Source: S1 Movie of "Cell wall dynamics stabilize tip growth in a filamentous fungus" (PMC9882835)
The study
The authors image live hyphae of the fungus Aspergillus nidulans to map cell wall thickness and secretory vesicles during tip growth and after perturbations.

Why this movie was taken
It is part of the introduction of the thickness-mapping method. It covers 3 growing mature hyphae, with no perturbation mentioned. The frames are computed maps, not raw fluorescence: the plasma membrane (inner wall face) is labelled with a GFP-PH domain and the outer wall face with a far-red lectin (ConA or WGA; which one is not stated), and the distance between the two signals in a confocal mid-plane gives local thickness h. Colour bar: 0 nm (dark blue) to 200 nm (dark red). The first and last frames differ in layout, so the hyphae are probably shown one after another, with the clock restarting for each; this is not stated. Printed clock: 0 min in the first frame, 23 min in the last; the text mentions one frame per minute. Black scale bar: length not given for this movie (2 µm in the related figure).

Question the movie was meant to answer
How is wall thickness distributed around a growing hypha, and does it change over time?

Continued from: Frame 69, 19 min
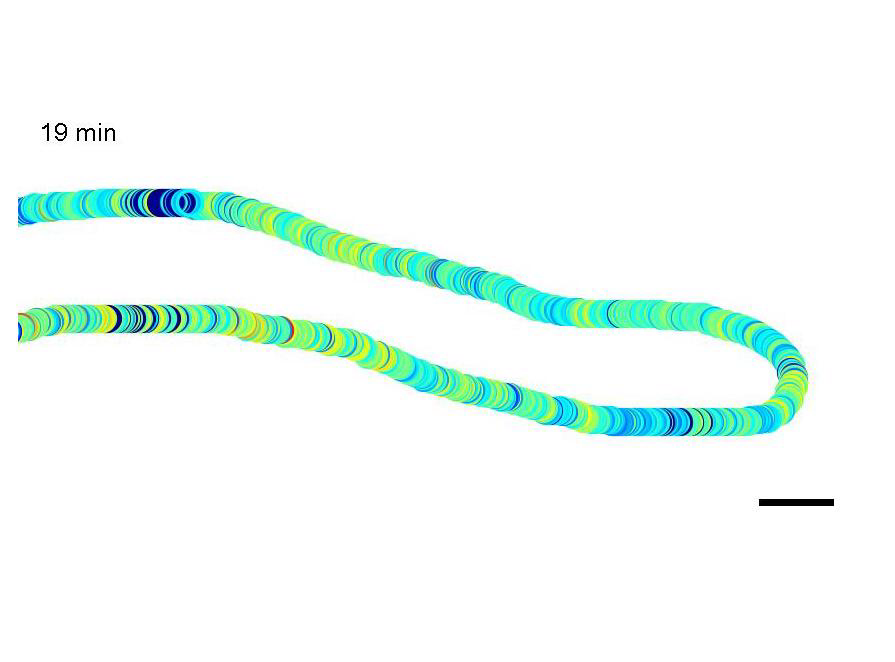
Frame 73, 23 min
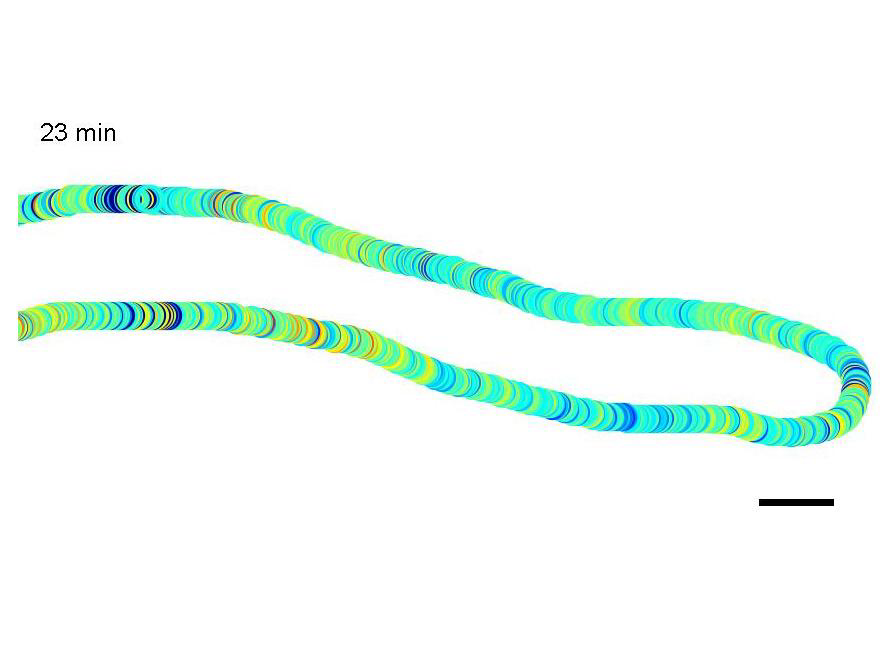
The third hypha keeps elongating at its tip, leaning slightly toward the lower side, its apex advancing about 0.83 of a scale-bar length in 4 min (about 0.4 µm/min if the bar is 2 µm), below its opening pace of nearly 0.7. By 22 min the lower shoulder swells outward and leaves a small notch that stays put at 23, so the secretion zone has probably shifted that way and the wall behind is already setting. The overall course has hardly changed yet.

The foremost wall has patches of about 130–160 nm at 20–22 min, then mostly reads 90–120 nm at 23, with thin readings again just above. Averaged over the apex, it is now within about 10 nm of the wall behind, mainly because that wall has risen to nearly 90 nm. If the channels were recorded in sequence, growth of roughly 7 nm per second could bias the apical values, but would not by itself put thick beside thin.

The flanks stay near 60–110 nm without a convincing trend over these few minutes, and near-zero stretches fade and return without bulging. Over its whole 23 min this hypha bends twice while its older flanks thicken by only about 15 nm, and over similar times the first two gained about 10 and 17 nm. Shape is thus remodelled while wall thickness is held within a narrow range.

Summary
Each hypha is a pressurised tube that extends only at its tip. In filamentous fungi, secretory vesicles supply membrane and wall synthases there; turgor stretches the young wall, which then stiffens into the flanks. Thickness therefore depends on supply keeping pace with expansion.

All three hyphae, almost certainly shown in sequence, grew without bursting or a clear pause, but each slowed: from about 0.8 to 0.4 µm/min in the first, 0.9 to 0.5 in the second and 0.7 to 0.45 in the third, if the bar is 2 µm. The first advanced about six bar lengths in 20 min, bent toward its upper flank from 3–4 min and back after about 13 min, leaving notches in one flank. The second turned down from 3–4 min and up from 12–13 min. The third straightened from about 13 min and its lower shoulder swelled at 22–23 min. Bends kept their shape, so the wall set within minutes, while the secretion zone probably shifted within the dome.

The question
The movie answers in large part. Wall thickness is fairly even, mostly 50–110 nm, and changes slowly. A mild pattern recurs: the apex reads thicker than the wall 1–2.5 bar lengths behind it in nearly every frame, by about 15–30 nm on average, then come the thinner young flanks, then somewhat thicker old flanks. In the third hypha the apical excess has nearly gone by 19–23 min. Single apical extremes last a minute or less and are probably errors. Near-zero readings on the flanks of the second and third hyphae fall mainly where the wall runs horizontally in the image, so they are probably fitting failures.

The older flanks thicken gradually: averaged over both sides, from about 81 to 91 nm, 67 to 84 nm and 79 to 94 nm in the three cells. Averaging both sides largely cancels a simple shift between channels, and the apex does not rise in parallel, so late addition of wall is plausible, as described behind the extension zone in *Neurospora* (PMC7389182). Changing labelling or focus could still contribute. Another growing hypha from this study (S2 movie) shows a smaller rise, about 84 to 89 nm, at steady speed, so slowing is not required. Its apex is not consistently thicker, so apical thickening is not a general rule. Few cells and unknown measurement error limit generality.

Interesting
1. Hyphae meander, and their flanks keep the bends. In the S2 movie the RAB11-marked vesicle cluster lies toward the lower side of the dome while that hypha bends downward, which fits a wandering secretion zone here. I am confident of the turns, less so of their cause. Tracking vesicles and contour together would show whether displacement precedes each turn.

2. The first hypha's upper flank keeps a thick patch, about 100 nm at 0 min and 115–130 nm from 6 min on, while the thick stretch around it lengthens. It could be a local deposit or a scar of uneven growth. Persistence is fairly certain, real thickening moderately so. Repeating with the other lectin and electron microscopy of the same site could test it.

3. All three hyphae slow while their flanks thicken. Supply may fall less than expansion, or the two may be unrelated effects of age or illumination; I am sure of the slowing, not of a link. Imaging at lower light doses, with a synthase marker, would separate these.

4. Thin subapical wall does not bulge, such as the second hypha's 45–60 nm stretch. Cross-linking may set stiffness more than thickness does, but the mechanism is a guess. Measuring strain on osmotic deflation, with and without cross-linking enzymes, would test it.

